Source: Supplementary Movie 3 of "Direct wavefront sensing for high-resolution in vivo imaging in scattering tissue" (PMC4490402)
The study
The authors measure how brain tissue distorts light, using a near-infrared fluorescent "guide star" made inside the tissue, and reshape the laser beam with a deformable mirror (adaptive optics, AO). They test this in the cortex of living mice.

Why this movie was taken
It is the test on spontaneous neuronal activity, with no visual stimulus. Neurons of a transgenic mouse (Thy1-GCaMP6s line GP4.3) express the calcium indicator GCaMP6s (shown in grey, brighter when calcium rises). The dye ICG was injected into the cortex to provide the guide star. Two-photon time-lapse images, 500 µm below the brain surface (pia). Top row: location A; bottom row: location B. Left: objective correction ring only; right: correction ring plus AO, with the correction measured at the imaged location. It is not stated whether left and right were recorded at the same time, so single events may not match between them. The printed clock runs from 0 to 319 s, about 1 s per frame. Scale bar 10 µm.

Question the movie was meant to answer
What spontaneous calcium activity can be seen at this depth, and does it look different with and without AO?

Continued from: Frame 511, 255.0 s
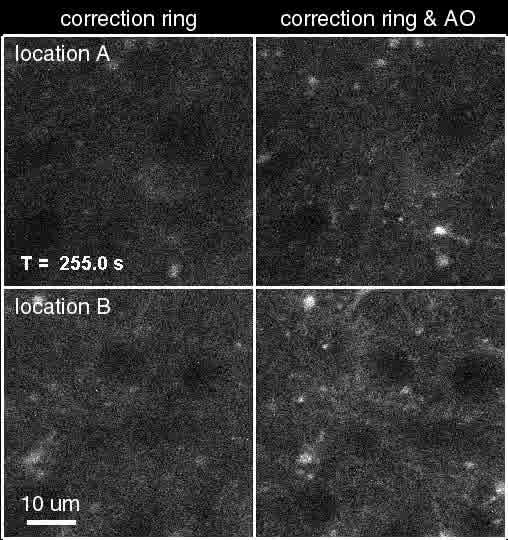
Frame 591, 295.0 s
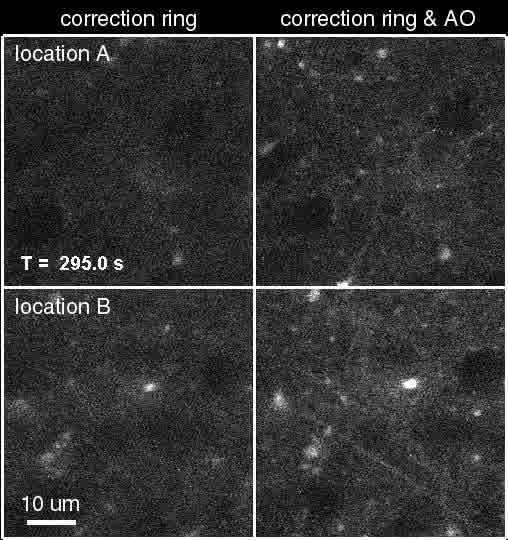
A neuron next to location B's dark cells keeps signalling, and tissue shifts sometimes bring its soma into view. The spot beside the dark cell flares at 261-262 and 271-272 s in both views, and without AO again at 292-294 s, fading over one to three seconds as calcium would. With AO, an intense soma-sized body with a short process appears at 282 s within about 2-3 µm, when the dark cells change and the plane is clearly displaced, and a compact spot is back at 295 s. The spot is therefore probably this cell's dendrite, cut just above or below its soma, and may be the one seen near a dark cell since 11 s. Its usual start, one second past a ten-second mark, points to calcium events on a regular timetable rather than to motion alone. An edge soma is also bright with AO at 258-263 s.

In location A with AO, the convergent group fires at 256, 268-270 and 289-290 s, at 268 s beside the ringed soma, again supporting two cells. The soma flares modestly at 273 s, with bright puncta and their processes, and at 281 s, and is hazy at 275 and 282 s. Without AO it brightens at 274 and 277-279 s.

Without AO, the 268 s burst and the 282 s soma are absent, again favouring separate recordings.

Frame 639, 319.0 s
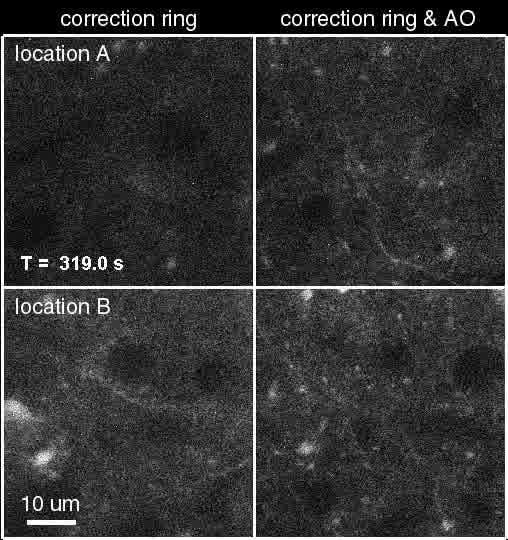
Activity stays sparse and brief to the end. In location A without AO the familiar soma flares for one second at 301 s and returns more weakly with dendrites at 310 s. In location B without AO, an edge soma brightens at 308-310 s; at 310 s both views show it as a bright rim with a tapering process, the clearest view of this neuron. It is lost by 311 s. At 319 s without AO it brightens again, with a nearby compact profile and a long thin neurite passing beneath the dark cells, none clearly so at 315 s. The dark cells keep their places, so spike-driven calcium entry probably explains most of this last event. AO shows no matching burst at 319 s, again favouring separate recordings.

With AO, the convergent group fires at 296-297 and briefly at 308 s. Two oblique, beaded neurites, probably axons or spiny dendrites, light at 299 s and are lost by 303 s. Location B's intense spot is gone at 299 s and returns at 302-303 s as a dark cell disappears, supporting depth motion. Without AO, however, that spot reappears at 311 s with both dark cells visible, so calcium probably contributes.

In location A with AO, the soma forms a ring at 299 s, then stays hazy. A short neurite lights at 311 s and a long, curved one, probably an axon or thin dendrite, at 319 s.

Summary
In this cortex, mostly pyramidal neurons report spiking through GCaMP6s: calcium enters through voltage-gated channels, the indicator brightens, and the signal fades as calcium is cleared. Activity was sparse and brief, with different neurites taking turns against dim neuropil.

In location A, one group of converging neurites lit together with AO about 25 times (strongest at 38-40, 51-52, 128-129, 138, 141-150, 158-159 and 227-230 s). About 13 µm away, a separate soma fired on its own, most strongly with AO at 139 and 244 s and without AO at 29 and 97 s, usually for one to three seconds; at 30, 50 and 201 s both views caught it.

In location B, trunk-like processes stayed lit between flares (26, 40, 100, 240-243, 251-252 s), an edge neuron fired without AO at 160 and 168-170 s and in both views at 310 s, and a spot beside a dark cell flared again and again, probably a dendrite of a soma just out of focus. That soma came into view when the tissue moved, at 153 s without AO and 282 s with AO.

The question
The movie answers this partly. It clearly shows calcium signals at 500 µm in somata, neurites and puncta, and the two views show closely matching planes on average. Structural visibility differs with AO: puncta barely seen without it at 0 s, a thin oblique neurite and a beaded one at 179 s, and a long curved neurite at 319 s. Location A's converging group rose to about three times its resting signal with AO and about twice without, although these were probably different bursts. Without AO, somata and thicker processes still show (97, 160 s), as do some thin neurites (83, 319 s), usually dimmer or more blurred.

Whether AO reveals more or larger events remains unsettled. The tissue's jitter shows little match between views and strong events often lack a counterpart (97, 139, 244 s), so the recordings were probably made at different times; matches (11-12, 171, 271, 310 s) can come from shared timing.

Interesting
First, the activity is not purely irregular. Location A's converging group and location B's spot both follow a period of 10.0 s; most of the spot's flares start one second past a ten-second mark, in both views. The visual-stimulus movies of this study show the same ten-frame cycle, so a timed drive is my guess, although this movie is described as spontaneous. A movement cycle is another candidate, because some tissue shifts also seem to follow it. The stimulus and movement logs for these recordings would decide.

Second, the same converging branches lit together throughout. This could be one cell's dendrites or a recurring ensemble. I am sure of the reuse, but not of which. Sparse labelling with fast volumetric imaging, or patch recording, could decide.

Third, sudden losses have two causes. A one-second fall can be calcium alone, because in this line the signal halved in about 0.4 s after visual responses (PMC4177405), and the soma's falls at 97-99, 139-140 and 244-246 s fit that roughly. At 153-154 s without AO, and at 282 s with it, landmarks changed too, so tissue motion is likely; its source is a guess. A calcium-insensitive marker would separate the two.

Fourth, thin processes dimmed before their soma (97-98 and 160-162 s, without AO). This could reflect faster clearance where membrane area per volume is high. I am only moderately sure, because a depth shift or low signal could mimic it. Fast line scans along one dendrite and its soma during evoked spikes would test it.

